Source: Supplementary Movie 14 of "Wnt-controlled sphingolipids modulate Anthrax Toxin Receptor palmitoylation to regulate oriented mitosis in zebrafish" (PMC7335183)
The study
The authors alter sphingolipid synthesis and Wnt5 signalling in zebrafish embryos and measure how dorsal epiblast cells orient their divisions during gastrulation, relative to the animal-vegetal axis of the embryo.

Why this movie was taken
It belongs to a set following spindle movement in single dividing epiblast cells of live embryos. GFP-doublecortin (green), which labels microtubules, was expressed mosaically by injecting mRNA into one cell of eight, and centrosome positions were tracked over time. From the movie order, this is most likely an embryo injected with a morpholino against sptlc1, a subunit of the enzyme that starts sphingolipid synthesis, without added sphinganine (a sphingolipid precursor); the exact condition is not confirmed. Embryos were imaged by confocal microscopy with the animal pole up, so the animal-vegetal axis is vertical. Single panel; no printed clock or scale bar, and frame interval not known.

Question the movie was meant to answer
How does the mitotic spindle move and orient over time in this cell, relative to the embryonic axis?

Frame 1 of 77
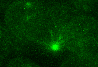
This epiblast cell of a gastrulating zebrafish embryo appears to be before or at the start of spindle assembly, with its microtubules gathered on one dominant organising centre. GFP-doublecortin, which binds the microtubule lattice, concentrates in a single compact aster, and a few faint fibres fan from it, mostly toward the animal pole. No second pole of similar strength and no bipolar spindle can be seen, so the two centrosomes may still lie close together, or one may sit outside the focal plane. The weak focus farther toward the animal pole could belong to this cell or a neighbour. The darker zone on the aster's vegetal side is probably a poorly labelled neighbour, as expected from mosaic injection, so the aster may lie near the cell edge.

In dividing cells generally, duplicated centrosomes separate around the nucleus, motors and microtubules build a spindle between them, and cortical dynein pulls on astral microtubules to rotate it. Dorsal epiblast cells normally tend to divide along the animal-vegetal axis, guided by Wnt signalling. The experiment asks whether the spindle still finds and holds that axis when sphingolipid synthesis is probably reduced, which could alter membrane-based cues. No spindle angle can be measured yet.

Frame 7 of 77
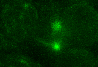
The cell now shows two microtubule asters lying almost exactly along the animal-vegetal axis, most likely its separated centrosomes in prophase. A second aster gathers on the animal side: the first sends a slightly slanted bundle that way, then two curved strands enclose a dim gap and meet a diffuse patch, which condenses into a distinct focus by frame 7. No spindle fibres fill the gap, which is probably the nucleus excluding the microtubule label, with the strands skirting its surface; a bipolar spindle seen slightly out of focus is less likely.

The new aster appears at a distance rather than splitting from the first, so the centrosomes had probably already separated, making the earlier idea that they lay close together less likely. It may have moved into the focal plane or gained microtubules as it matured. The weak focus noted earlier was not this aster.

The vegetal aster barely moves while keeping a fibre bundle directed sideways, possibly astral microtubules reaching the cortex. Alignment of the pair at this moment does not fix the later division axis.

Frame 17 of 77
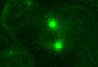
The centrosome pair is now turning off the animal-vegetal axis, so this cell did not hold the alignment seen in frame 7. The pair first leans slightly one way, returns to the axis around frame 12, then keeps turning past it to about 15 degrees on the other side. From frame 10 onward the asters shift sideways in opposite directions by similar amounts, which means rotation of the pair rather than drift of the cell. Their spacing steps up by about 15 percent around frames 10 and 11 and then holds steady. The gap between them stays free of a spindle, so the cell is probably still in prophase with its asters sliding around the nucleus.

The animal aster brightens to match its partner, through microtubule build-up, focus or both. It briefly extends faint fibres along its direction of travel, as pulling on astral microtubules would predict, although in cultured RPE-1 cells dynein on the nuclear envelope, rather than at the cortex, positions prophase centrosomes (PMC10791920). The vegetal aster moves away from its sideward fibre bundle, which fades by frame 17, so that bundle was probably not winning the tug. One cell cannot tie this to sphingolipid loss.

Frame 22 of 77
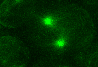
The centrosome pair resumes turning after a pause, carrying its axis farther from the animal-vegetal axis. Its tilt stays near 15 to 20 degrees through frame 20, then reaches about 30 degrees by frame 22. This stop-and-go motion suggests a changing balance of forces on the asters rather than steady turning.

The asters still move sideways in opposite directions, but the animal one travels farther. Faint fibres reappear ahead of it in frames 21 and 22, as they would if dynein were reeling in astral microtubules there; pushing from elsewhere remains possible. Neighbouring cell outlines also shift, so some movement may be tissue or focal drift.

Aster spacing, no longer constant, grows by roughly a tenth. Centrosomes separating around the nucleus, probably driven by kinesin-5 and dynein, would explain this; a tilted pair flattening into the focal plane could contribute. Microtubules bow between the asters along one side, most clearly as a curved strand in frame 18, as they would if they skirted an intact nucleus. The gap still holds no spindle, so the division angle is not yet fixed.

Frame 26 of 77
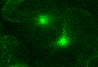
The centrosome pair pauses briefly through frame 23, then keeps turning while its asters move apart, reaching about 43 degrees from the animal-vegetal axis by frame 26. The asters again travel in opposite sideways directions, the animal one farther, as they would in rotation plus separation rather than simple cell drift.

Spacing grows steadily from frame 24, ending about 15 percent beyond frame 22. Prophase centrosome separation explains this best: the asters stay round, the gap between them darkens rather than filling with fibres, and there are no half-spindles of the kind anaphase would leave. A pair flattening into the focal plane could still contribute. The animal aster becomes dimmer and more diffuse, which could mean microtubule remodelling or that aster leaving focus.

The vegetal aster sharpens a fibre bundle toward the animal side and a weaker one to the side, straddling the line between the asters. These probably skirt the nucleus, although astral microtubules are possible. The earlier bowed connection no longer visibly reaches the animal aster. Nothing here shows the pair being drawn back to the embryonic axis.

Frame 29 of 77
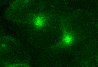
The centrosome pair keeps turning as it separates, and its axis now lies closer to perpendicular to the animal-vegetal axis than parallel to it. The tilt grows from about 43 to 59 degrees, mostly by frame 28; over the last step turning slows while separation continues. The vegetal aster now moves at least as far as the animal aster, both outward, so neither side is simply an anchor.

The spacing grows by another 15 percent or so, reaching about one and a half times the frame 17 value. Flattening alone would require a steep earlier tilt, hard to reconcile with two sharply focused asters, so real separation around the nucleus is the favoured reading. The dark gap holds no spindle or midzone, which argues against anaphase, although the nucleus itself is unlabelled.

The animal aster looks broader, with short radial fibres, consistent with astral growth. The vegetal aster moves away from its two trailing bundles, which open toward the cell interior; they probably run along the nuclear envelope rather than pull that aster outward. Kinesin-5 sliding between the asters, or dynein pulling at the nuclear envelope or cortex, could drive the separation.

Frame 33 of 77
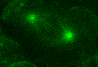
The centrosome pair is now mainly separating rather than turning, as expected late in prophase. Aster spacing grows by about a fifth, to roughly 1.8 times the frame 17 value, while tilt increases only from about 59 to 65 degrees off the animal-vegetal axis. Flattening into the focal plane now looks inadequate as the main explanation.

The animal aster makes most of the outward movement through frame 32, while the vegetal aster barely advances. This could reflect stronger pulling on the animal aster or unequal resistance to pushing between them. In frame 33 both asters shift toward the animal side, probably partly from tissue drift.

The vegetal aster's two bundles become less distinct, and faint diffuse signal begins to enter the dark gap in frames 32 and 33. If the gap is the nucleus, its envelope may be starting to become permeable, letting the label in; a small focal shift is the alternative. The animal aster becomes smaller and dimmer, through focus or microtubule loss. Slower rotation suggests the oblique centrosome axis is settling, with no correction toward the embryonic axis.

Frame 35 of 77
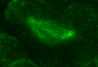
The cell is now assembling its mitotic spindle. In two frames, microtubules invade the dim gap between the asters and build a tapered array, faint and patchy in frame 34 and continuous with internal fibres by frame 35. Signal midway between the asters roughly doubles while both asters lose their round, concentrated signal, consistent with microtubules redistributing into the spindle.

The likeliest trigger is nuclear envelope breakdown. The gap was then an intact nucleus, and the bundles skirting it ran along its envelope. An anaphase midzone seems unlikely: the array is broadest midway, converges on both poles and shows no furrow. Without a nuclear label this remains inference, and a small focal shift may contribute.

Pole separation stops growing and holds nearly steady, while the axis tilts slightly further, to about 70 degrees from the animal-vegetal axis. The spindle therefore starts almost crosswise, inheriting its angle from the centrosomes, and could still rotate before anaphase.

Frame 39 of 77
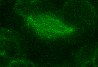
The cell is filling out its new spindle while pole separation holds nearly constant, as expected in prometaphase. By frame 36 microtubules close much of the dim zone on the array's vegetal flank, and by frame 39 a fuller spindle spans both poles. The signal evens out as the vegetal pole loses its bright focus, consistent with more polymer lying within the spindle, although a focal change could dim the pole too. A bundle along the vegetal flank stands out in frame 37, then blends into the body, perhaps as fibres are captured or rearranged.

The new spindle makes no sustained turn: its tilt fluctuates between roughly 70 and 80 degrees from the animal-vegetal axis, ending near 75. Its body and vegetal pole shift toward the animal side while the animal pole stays nearly still, which could mix small rocking with tissue movement. No furrow or elongation marks anaphase, and chromosome alignment cannot be judged. So far, assembly has preserved the crosswise angle.

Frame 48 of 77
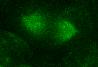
The cell has entered anaphase, with its spindle still lying nearly crosswise to the animal-vegetal axis. Through frame 45 the spindle stays bipolar and symmetric at almost constant length, as in late prometaphase or metaphase. It then splits quickly: the microtubule signal thins midway by frame 47, and by frame 48 two dense half-spindles flank a dim interzone crossed by faint signal. Pole separation grows by about an eighth in these last frames, most of it outward along the existing axis.

Separase has probably released the sister chromatids. The chromosomes, unlabelled here, probably sit near the inner faces of the half-spindles, while sparse interpolar microtubules span the interzone. Midzone sliding and cortical dynein could both drive the poles apart.

Before splitting, the spindle rocks from about 75 degrees to about 85, then returns to about 77. The study's supplement describes wild-type epiblast spindles making discrete episodes of directed rotation onto the embryonic axis; this spindle shows only small fluctuations between assembly and anaphase. No furrow is visible yet, and nothing has restored embryonic alignment.

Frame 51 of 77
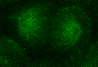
The cell is carrying anaphase further, drawing its half-spindles apart while the poles move outward along the existing axis. Pole separation grows by roughly another 15 percent between frames 48 and 51, yet the tilt stays near 78 degrees from the animal-vegetal axis, so elongation is extending the crosswise orientation rather than correcting it.

The GFP-doublecortin signal in each half becomes broader, dimmer and less tapered, mostly in frames 50 and 51, while the interzone darkens. Kinetochore fibres are probably shortening as astral microtubules expand, as anaphase cells generally do with falling Cdk1 activity; some focal change could add to the dimming. By frame 51 a faint fibre extends outward from the animal-side pole, a candidate astral link to cortical dynein. A small dim pocket inside the opposite pole's curved edge could be chromatin excluding microtubules, but it is too faint to assign.

No compact midzone bundle or furrow is visible, so cytokinesis has not visibly begun.

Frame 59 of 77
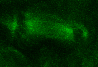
The cell has moved into late anaphase or early telophase and is remodelling its half-spindles into small polar asters and a central spindle. GFP-doublecortin drops out of a pocket behind each pole, first hinted at by the vegetal-side pole and cleanly open at both by frame 56. These pockets probably hold the separated chromosomes, now compact and close to their centrosomes. That supports the chromatin reading of the faint pocket in frame 51, and suggests frame 48's placement of chromosomes at the inner faces no longer holds: the dense signal now lies on their midzone side.

Between the pockets, microtubules fill the formerly dim interzone and gather into a narrower band, as antiparallel bundling by PRC1 and kinesins generally produces. Astral fibres curve around the vegetal-side pocket.

The poles separate by another 15 percent or so, mostly by frame 56, then nearly stop. Tilt ends near 83 degrees, so the division stays crosswise. The narrowing could accompany early furrowing, but without a membrane label no furrow is confirmed.

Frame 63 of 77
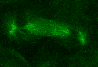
The cell is consolidating its central spindle while pole separation has stopped, as expected around telophase. Between the chromosome pockets, the broad microtubule array narrows by about a quarter, mainly from its animal flank, especially around frame 61. Its dimmer middle fills in, leaving a more even band with sharper edges. Antiparallel microtubules are probably bundling further, perhaps with early cortical ingression. However, the band has no local waist or compact midbody, so a furrow remains unconfirmed.

Both polar asters become elongated across the spindle axis. The vegetal-side aster loses most of the arc that curved around its pocket and condenses into a short bar, while faint fibres cross the edge of the other pocket. Asters may be flattening against the chromatin, or paired centrosomes may be starting to separate within them; the label cannot tell these apart.

Both asters shift vegetally, the vegetal-side one about twice as far. Some of this is probably cell or tissue movement, and loss of the arc accounts for part of the larger shift. Tilt stays near 82 degrees, keeping division crosswise to the embryonic axis.

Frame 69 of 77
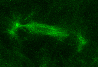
The cell is compacting its central spindle in telophase while its polar asters reshape around the chromosome pockets. The microtubule array narrows by roughly a third, mainly from its animal flank, and by frames 67 to 69 its diffuse signal resolves into lengthwise bundles. Antiparallel crosslinking with loss of unbundled polymer would produce this; furrow ingression could help squeeze the array, but there is still no local waist or midbody.

The animal-side aster gradually resolves into two foci linked by a bridge. That favours the earlier idea of paired centrosomes separating, although no centrosome marker proves it. A thin bundle links one focus to the central spindle and skirts the pocket, probably along the reforming nucleus. The opposite aster bends into an outward-pointing chevron, its arms flanking its own pocket, but shows no clear pair.

Pole separation stays nearly constant. Tilt eases only to about 79 degrees, within uncertainty from the split aster, so division remains crosswise.

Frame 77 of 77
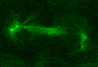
The cell is compressing its central spindle further as telophase proceeds, and each pole now appears to hold a paired centrosome. The microtubule array loses about another quarter of its width, again mainly from its animal flank, and fades at its vegetal-side end, leaving its densest segment near mid-spindle. Continued antiparallel bundling, probably helped by furrow ingression, would explain this. With no pinched midbody or membrane label, the movie ends without demonstrated abscission.

The opposite aster's chevron resolves into two linked foci, first separable around frames 70 and 71 and distinct by frame 74, strengthening the centrosome-pair reading. The animal-side pair reorients and draws slightly closer rather than separating further. One straight fibre extends obliquely from it toward the animal flank; a fainter one leaves the other aster vegetally. These are probably astral microtubules reaching toward the cortex.

Tilt remains about 80 degrees from the animal-vegetal axis, with little further pole separation. This cell therefore finishes nearly crosswise, its angle set largely before spindle assembly and never corrected, though one cell cannot assign that to sphingolipid loss.

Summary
In a dividing cell, centrosomes organise microtubules, separate around the nucleus and build the spindle that segregates chromosomes and sets the division axis. This cell begins with one visible GFP-doublecortin aster (frame 1). By frame 7 a second aster lies across a dim gap, nearly along the animal-vegetal axis. That gap was probably the intact nucleus, so frames 7–33 read as prophase: the centrosome pair turns to about 65 degrees off the axis while its spacing grows to roughly 1.8 times the frame 17 value. In frames 34–35 microtubules invade the gap, probably after nuclear envelope breakdown, and form a spindle at about 70 degrees. It rocks between about 70 and 85 degrees until frame 46. Anaphase splits it by frames 47–48, and the poles move apart until about frame 56. Through frame 77 the central spindle narrows and the polar asters become paired foci. No furrow or abscission is demonstrated.

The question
The movie answers partly: it describes this cell's orientation clearly, but not its cause. The centrosome pair starts near the animal-vegetal axis (frames 7–12), turns to about 43 degrees by frame 26, and reaches about 65 degrees by frame 33. The assembled spindle inherits this angle, about 70 degrees in frame 35. It then rocks without sustained rotation and enters anaphase near 77 degrees (frame 48). Elongation follows that line, ending near 80 degrees (frame 77), almost crosswise to the embryonic axis. Angles are projected, so tilt in depth and tissue movement add error. With one cell and an unconfirmed condition, the misalignment cannot be assigned to sphingolipid loss.

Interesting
First, the step missing here is rotation after spindle assembly. In companion Movies 13 and 15, spindles also assemble about 60 degrees off the axis but swing to within about 15 degrees in some four to nine frames, before anaphase. In Movie 15 the prophase pair also turns crosswise first, so that turn is probably not the defect. This spindle has about a dozen frames and never swings, which resembles the random fluctuation the supplement describes for wnt5b morphants. Weak cortical capture of astral microtubules is a guess. Confidence in the timing is fair, though the companions' conditions and frame intervals are unconfirmed. Scoring post-assembly rotation in many control, sptlc1-depleted and sphinganine-rescued cells, with a dynein marker, would test it.

Second, each polar aster resolves into two foci during telophase, the animal-side one by about frame 69, the other from about frame 70 and clearly by 74. Centrosome pairs may be separating for the next cycle; in other cells, centrioles separate at mitotic exit (PMC4682042). Paired foci also appear at the poles in companion Movie 12, so this is probably not special to this embryo. Confidence is moderate; centrin or pericentrin labelling would separate this from aster reshaping.

Third, the compacted central spindle reaches toward the animal-side aster but fades before the opposite one (frame 77). It also lacks the pinched waist with a dark midbody notch seen in companion Movies 12 and 13. Daughters may clear midzone microtubules unequally, or ingression may be late, though a tilt in depth could produce the same picture. Confidence is low; volumetric imaging with PRC1 and membrane markers would decide.

